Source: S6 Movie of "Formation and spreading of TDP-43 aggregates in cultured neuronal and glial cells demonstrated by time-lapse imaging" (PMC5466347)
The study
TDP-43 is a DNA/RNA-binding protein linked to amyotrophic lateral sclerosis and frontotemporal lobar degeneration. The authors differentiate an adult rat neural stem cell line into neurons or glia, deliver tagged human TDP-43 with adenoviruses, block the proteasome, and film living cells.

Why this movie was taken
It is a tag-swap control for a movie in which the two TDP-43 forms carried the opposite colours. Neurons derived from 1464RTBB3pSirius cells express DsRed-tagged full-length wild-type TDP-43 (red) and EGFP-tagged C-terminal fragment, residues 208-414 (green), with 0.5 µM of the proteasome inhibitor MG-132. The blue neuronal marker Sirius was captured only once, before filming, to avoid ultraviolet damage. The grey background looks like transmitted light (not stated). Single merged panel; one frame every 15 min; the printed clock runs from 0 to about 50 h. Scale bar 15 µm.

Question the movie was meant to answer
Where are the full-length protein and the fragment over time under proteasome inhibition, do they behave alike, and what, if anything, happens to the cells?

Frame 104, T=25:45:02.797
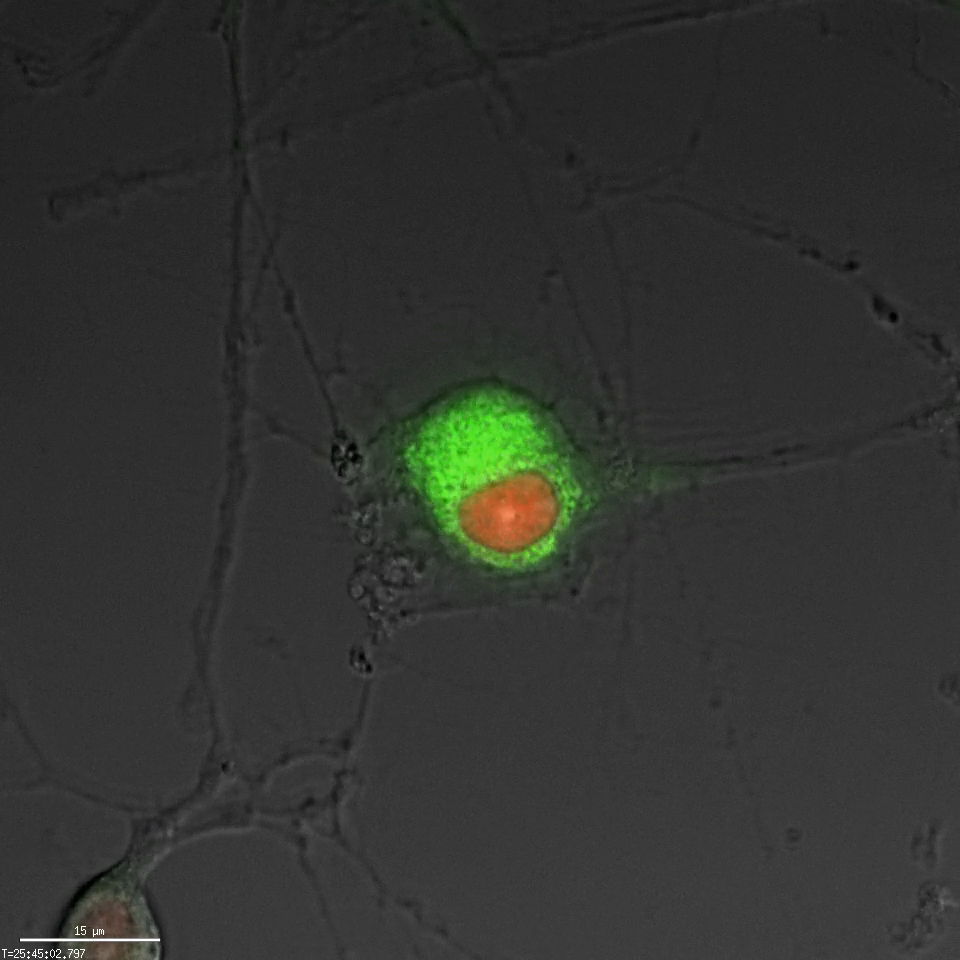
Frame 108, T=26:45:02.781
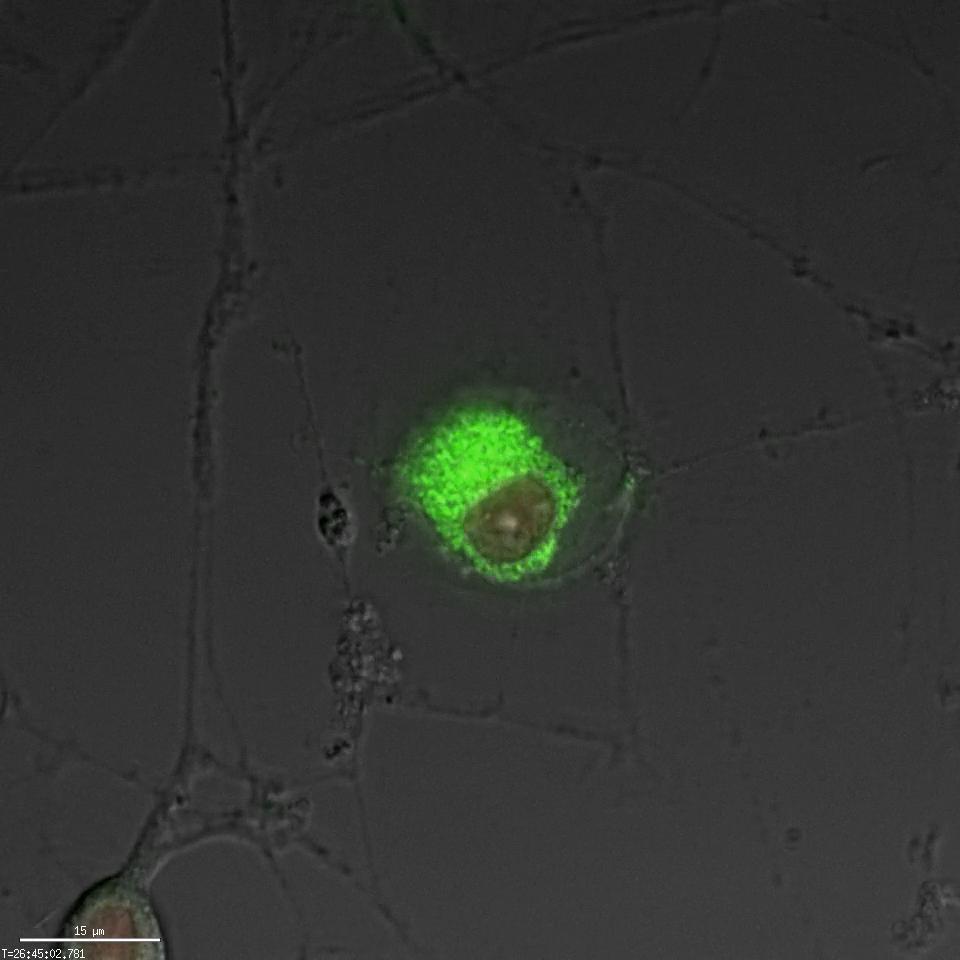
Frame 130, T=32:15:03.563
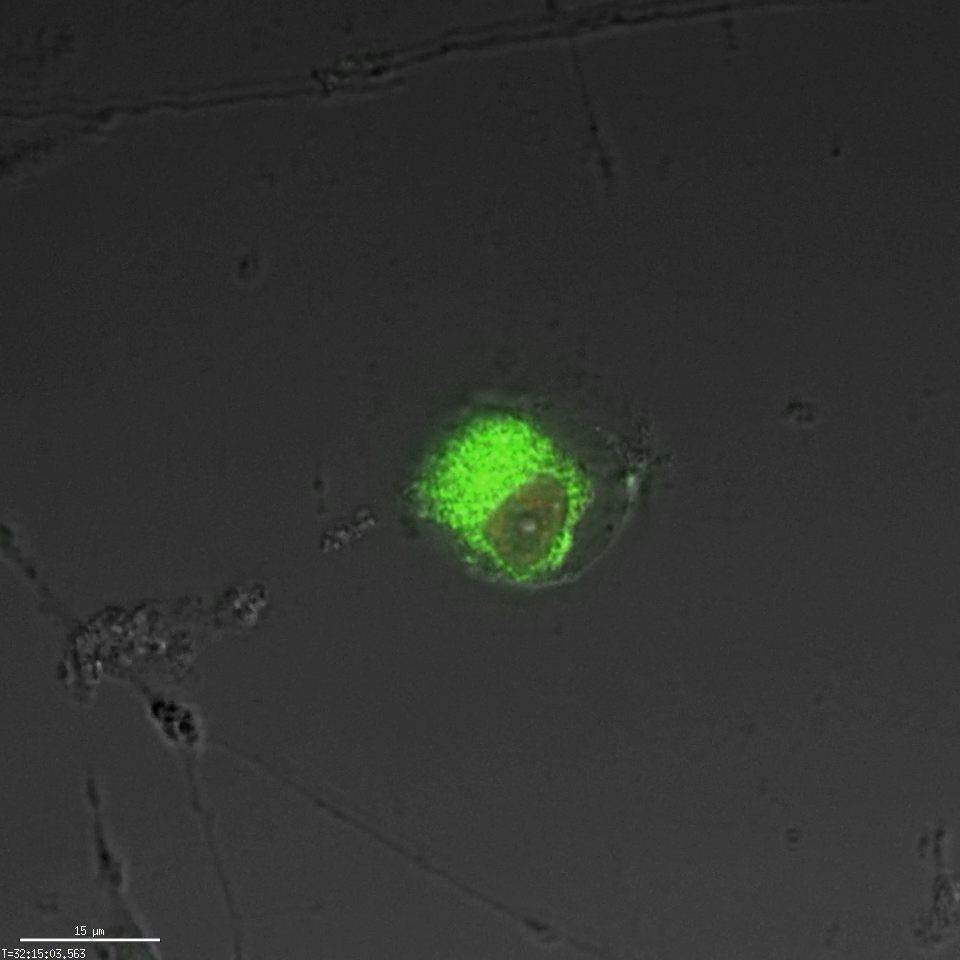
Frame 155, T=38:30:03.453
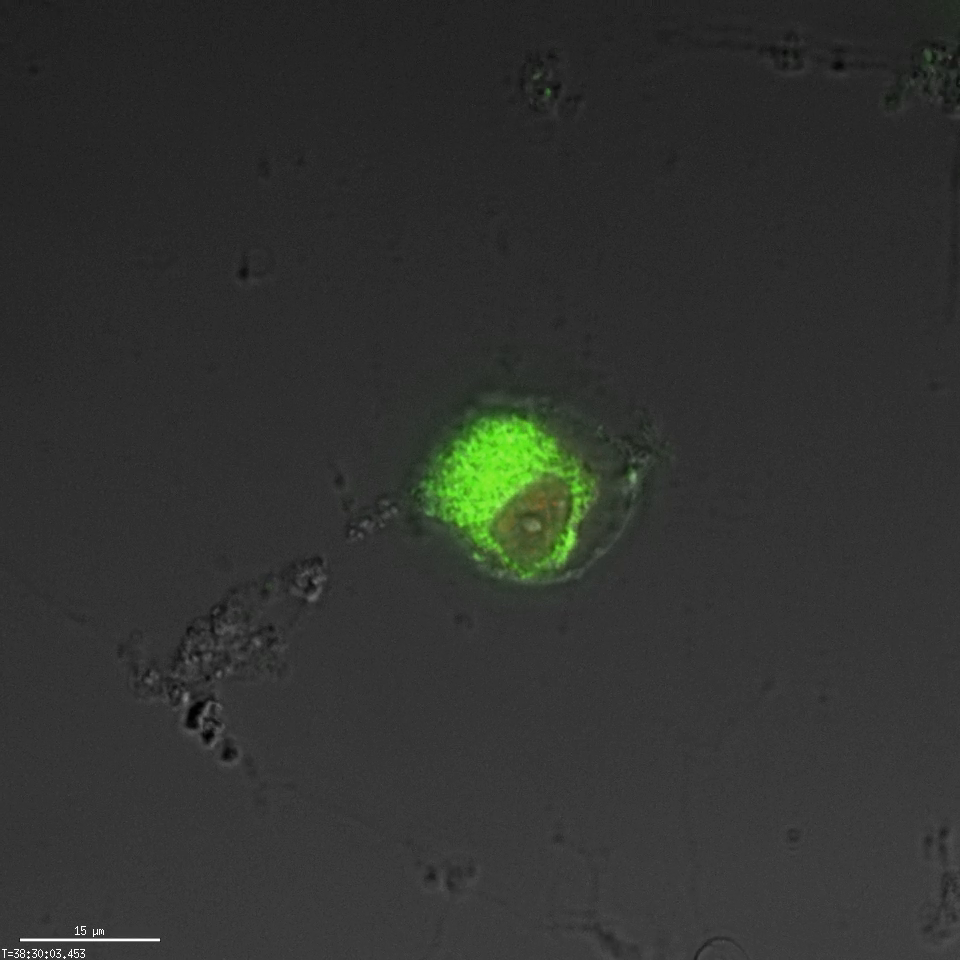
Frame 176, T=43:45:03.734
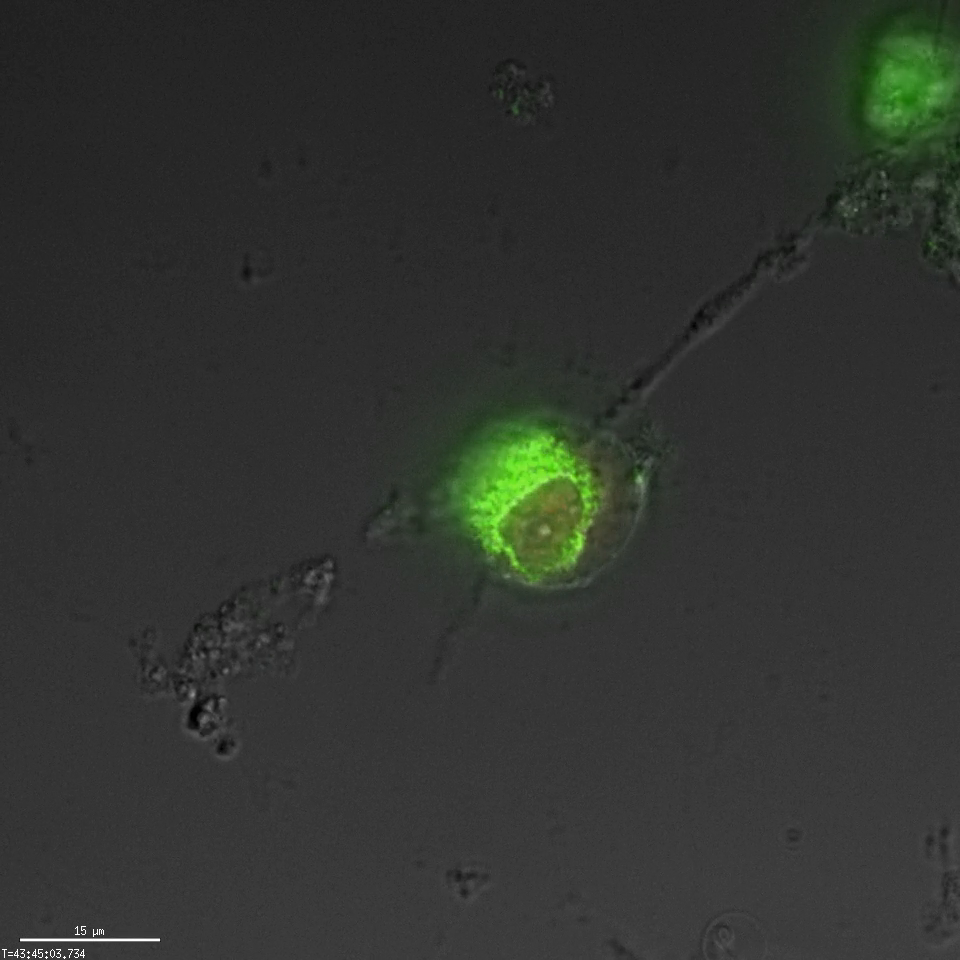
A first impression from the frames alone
One rupture separates the two TDP-43 forms by mobility: nuclear full-length protein escapes within minutes, fragment granules stay for about 23 h. Seen: nuclear DsRed is strong at frame 104, mostly gone by 108 and near its minimum by 109. The EGFP granular cytoplasm keeps its texture to frame 201. The soft EGFP halo and the lobe's EGFP haze shrink at the same time, so a soluble fragment pool probably escaped too. Known: the fragment keeps the glycine-rich tail and lacks much of the RNA-binding region. Inference: membrane failure acts as an accidental permeabilization assay. It suggests much of the fragment was immobile although no dominant inclusion was visible, while most nuclear full-length protein was soluble. Granules could be aggregates or organelle-trapped protein, and the brightest areas are near display saturation.

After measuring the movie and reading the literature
Bursting neuron loses full-length TDP-43, keeps fragment
In the two dying neurons where both proteins could be told apart, full-length TDP-43 left the nucleus when the cell burst while the disease-linked fragment stayed behind as granules, which the authors already report as the fragment being less soluble.

What could not be tested comes first: there is no membrane dye, FRAP, organelle marker, DsRed-alone control or unsaturated raw data. The film shows unequal loss of two proteins; insolubility is an inference.

Under proteasome block this neuron fills with green C-terminal fragment while red full-length TDP-43 stays mainly nuclear. It rounds, swells out a clear lobe and bursts. Nuclear red falls 105, 30, 11 across frames 107-109, and nearly to zero once green bleed is removed. The green body loses only about 6% on a display partly at its ceiling, a lower bound, and its grain lasts to the end. Diffuse green haze falls about 20%, consistent with some soluble fragment leaving.

The same contrast appears in 2 of 2 cells where the forms carry different colours. In S4, with tags swapped, nuclear green full-length drops at frame 138 and red granules do not. Free EGFP is lost while red TDP-43 stays in 3 of 3 cells in S2 and S3, so EGFP does not stick by itself.

Several measurements cut the other way. Red aggregates in S3 lost over half their signal in two frames. In S1, without the inhibitor, one cell that had bright nuclear red shrank and left a red remnant. The paper's blots show full-length as well as fragment in insoluble fractions. In both informative cells full-length is nuclear and fragment cytoplasmic, so compartment and form are confounded. I therefore call the interpretation partly supported.

The first reader's 'one rupture' and 'within minutes' need changing. Frames are 15 min apart, and nuclear red was already falling for an hour before. Integrated red halved while nuclear area shrank 12%, so in-plane swelling alone is not the cause. Rim red rose slightly, as leakage would predict. But total red halved too and out-of-focus green in the nucleus fell 27%, so focus or thickness remains a serious rival.

The source paper already has the main point. S4 Fig B prints this cell before and after, and the text concludes that the fragment is more insoluble after death, citing both tag orders. Its electron microscopy shows granular aggregates without a bounding membrane. Independent FRAP found nuclear TDP-43 about 80% mobile, inclusions 21%, diffuse fragment 93%. What remains unreported in the passages I read is the timing, from two cells, and it is weak.

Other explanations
1. Focus or bleaching explains the sharp red loss: under 3%. Green and grey detail persist, the drop is stepwise, and S4 shows it in the other colour. For the earlier decline at frames 103-107, focus or thickness is a serious rival, about 50%.

2. Tag property (EGFP sticks, DsRed washes out): about 3% as sole cause. Against: S4 swap, and free EGFP lost in 3 of 3 cells. DsRed alone was not available.

3. Compartment rather than form (nuclear pool leaks, granular cytoplasm holds): not separable in either of the 2 informative cells. About 40% that it matters as much as form.

4. Fragment held in organelles rather than free aggregates: about 15% for a sizeable part. EM shows aggregates not membrane-bound but intermingled with lysosomal vesicles; not tested in this cell.

5. Nuclear DsRed moves into cytoplasmic aggregates: under 5% for the sharp step, because body red falls too. A rise in the rim before rupture (13.4 to 20.5, frames 103-107) allows some redistribution earlier.

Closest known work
Nearest: PMC5466347 (source, passages read): same cell, same conclusion on relative insolubility. Left as new: only frame-by-frame timing.

PMC9171420 (passages read): FRAP in living rat neurons, recovery 0.80 for nuclear GFP-TDP-43, 0.21 for GFP-TDP-25 inclusions, 0.93 for diffuse TDP-25. Same contrast of mobility; differs in fragment (220-414) and method (bleaching, living cells).

PMC3013128 (passages read): C-terminal fragments in insoluble fractions, as background; no live rupture in passages read.

PMC10931518 (opened, only a methods passage returned): abstract says RNA-dependent complexes retain nuclear TDP-43.

Not opened, abstract or opening only: PMC2941488, PMC5935693, PMC13553071.

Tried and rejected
Whole-cell EGFP as retained fraction: rejected, display saturates. Automatic nucleus segmentation failed after rupture; fixed disc used. Lobe signal too weak and haloed. S4 green-minus-red did not isolate the step. My first fixed S4 disc overstated the slow decline as about half; a tracked disc gives about 30% before frame 137. In-plane nuclear swelling as sole cause of the early decline: rejected, since integrated red fell while area shrank. S5 EGFP drop coincides with focus change. Late red rise not pursued.

